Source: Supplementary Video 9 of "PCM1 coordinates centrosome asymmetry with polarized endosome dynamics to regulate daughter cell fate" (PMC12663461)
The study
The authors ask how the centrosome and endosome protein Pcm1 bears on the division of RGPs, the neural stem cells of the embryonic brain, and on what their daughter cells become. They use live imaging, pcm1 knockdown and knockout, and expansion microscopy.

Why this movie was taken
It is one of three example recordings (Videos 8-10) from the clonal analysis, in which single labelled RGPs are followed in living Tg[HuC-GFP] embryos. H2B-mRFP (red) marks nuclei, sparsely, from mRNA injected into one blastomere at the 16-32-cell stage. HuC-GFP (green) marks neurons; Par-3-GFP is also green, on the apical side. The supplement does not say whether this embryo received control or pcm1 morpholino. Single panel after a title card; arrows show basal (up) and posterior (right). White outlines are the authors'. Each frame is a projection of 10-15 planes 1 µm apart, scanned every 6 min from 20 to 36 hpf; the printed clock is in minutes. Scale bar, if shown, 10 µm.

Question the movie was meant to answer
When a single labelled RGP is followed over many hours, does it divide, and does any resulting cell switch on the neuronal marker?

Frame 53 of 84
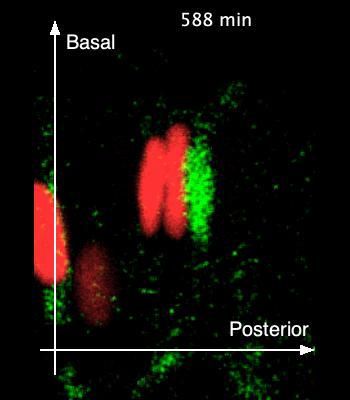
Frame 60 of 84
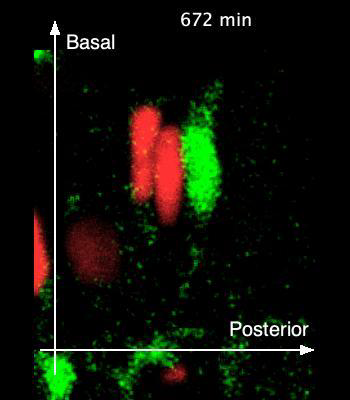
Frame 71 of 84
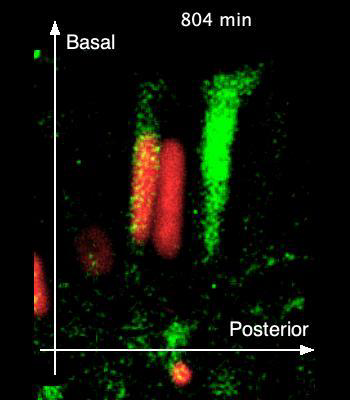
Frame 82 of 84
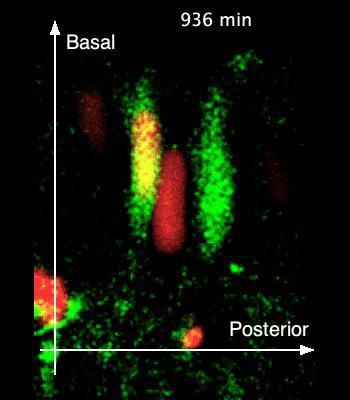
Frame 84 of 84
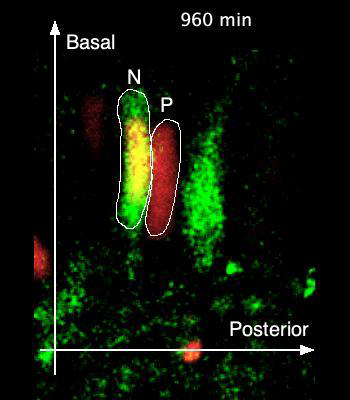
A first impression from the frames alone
A dim neighbour rounds apically, takes a crescent form, shrinks and then moves basally: a probable second neighbour mitosis. The nucleus is elongated at 468-552 min, becomes broad and round by 636-732 min, appears as a faint crescent at 756 min, and is clearly smaller from 780 min. A nucleus in the same column then moves basally, reaching the clone's basal level by 900 min. The order matches the labelled mother: apical rounding, condensed shape, smaller product, basal return. Only one product is seen, so its sister would have to lie outside the imaged depth. The notes never follow this cell.

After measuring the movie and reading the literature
Faint neighbour may divide, but out of view
One faintly labelled nucleus beside the followed pair rounds up, disappears from the imaged slice for one frame, and a nucleus about half its size then moves away from the ventricle; an ordinary stem-cell division is the leading explanation, but the division itself is not seen.

The decisive tests cannot be run first or last on this file: a plate or a sister in the z-stack, and nuclear volume. In the projection, 0 of 1 plates and 0 of 1 sisters are seen. The report concerns one nucleus in one movie.

Radial glia progenitors bring the nucleus apically, round up, divide, and send daughter nuclei basally. A faint, unmarked nucleus beside the clone follows much of this outline. It is elongated until 600 min, round from 624 to 744 min, and after a gap is replaced by a compact nucleus that elongates and travels basally. Its anterior offset from the clone stays near -65 px, while its apicobasal offset runs from +111 px at 792 min to -62 px at 888 min. Median projected area falls from 2,527 to 1,123 px.

Two details change the reading. The "crescent" at 756 min is not condensed chromatin: it is dimmer than the interphase nucleus, and at 768 min the nucleus is absent. The track breaks when it matters. And this nucleus sits at the edge of what is projected: it lost most of its signal between 504 and 528 min without dividing and recovered. Planes were chosen to cover the labelled daughters.

A positive control exists. In Video 8, one dim neighbour rounds, becomes lobed, forms a plate with peak signal at least 60% brighter, and separates into two daughters. The same measurement in Video 9 finds no such brightening.

Division is still the leading explanation, at about 55%. The earlier dip lasted one frame; this loss lasts 17 of 17. The nucleus that returns is compact and bright, then dims as it elongates, as the Video 8 newborns do, and it starts apically and leaves at once.

Several measurements go the other way. The nucleus moves basally before vanishing and then appears 60 px more apical. Its brightening stays within its own earlier range. It never grows, unlike both labelled daughters. Around the gap the green neuron also shrinks and the edge neighbour is lost, which hints at a shared plane shift; and one undivided dim nucleus in Video 8 dwindles lastingly, though at the image edge. Clipping and replacement by another nucleus therefore keep about 20% each.

The paper neither mentions nor plots this cell; Fig. 3d crops it out. Even if proven, it would be an ordinary progenitor division of the kind described in zebrafish retina and mouse cortex.

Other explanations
1. Same nucleus partly leaves the slab, only a cap projected afterwards (about 20%). For: interphase dip (2,826 to 960 px, 504-528 min); at 744-768 min the cropped bright neighbour is also lost and the green neuron shrinks from 5,022 to 3,890 px, hinting at a shared plane or frame shift; 1 of 1 undivided dim nucleus tracked in Video 8 also dwindled lastingly (771 px to none), though at the image edge; planes were chosen to cover the clone. Against: dim-nucleus area does not track the green neuron or clone positively within the round phase (rho -0.22 and -0.06); no size recovery in 17 frames; compact bright shape at 780-792 min; directed basal travel.
2. A different dim nucleus enters the same column (about 20%). For: blank frame, dy jump 46 to 106, abrupt shape change at 612-624 min too, lasting smaller size. Against: constant dx, newborn-like brightness decay.
3. Death with chromatin margination (about 5%). For: crescent, shrinkage, central gap at 804 min. Against: smooth nucleus persists to 960 min and migrates; no fragments.
4. Bleaching or display scaling alone: does not explain the area loss, since clone area does not fall over the same frames.

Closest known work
Nearest: PMC2791877 (opened): H2B-RFP nuclear tracking in zebrafish retina; apical movement in G2, apical mitosis, brief persistent basal movement soon after division. Same sequence; differs in tissue and in sampling every 2-5 min.
PMC5931692 (opened): mouse cortical progenitors round up subapically, divide, and daughters move basally. Same sequence; differs in species and mechanical focus.
PMC7538155 (not opened; search abstract only): crowding and basal nuclear motion in zebrafish retina.
PMC12663461 (source, opened): same sequence for the labelled RGPs.
Left as new: nothing general; only that one unmarked neighbour in this clip may do the same.

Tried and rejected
Crescent as condensed plate: rejected, dimmer than interphase. Sister search at low threshold, frames 64-83: none. Integrated H2B as a halving test: 0.41 fits halving plus global dimming, but over 4-fold interphase swings make it non-diagnostic. Slab-shift test against the green neuron, clone, apical spot and left nucleus: no significant positive correlation within the round phase or after the gap; significant whole-series correlations exist (green area rho -0.58, left nucleus +0.43) but mix slow trends over time, and the left nucleus is cropped by the image edge. Video 10 as unsaturated calibrator: red also reaches 254-255, so only shape was used.

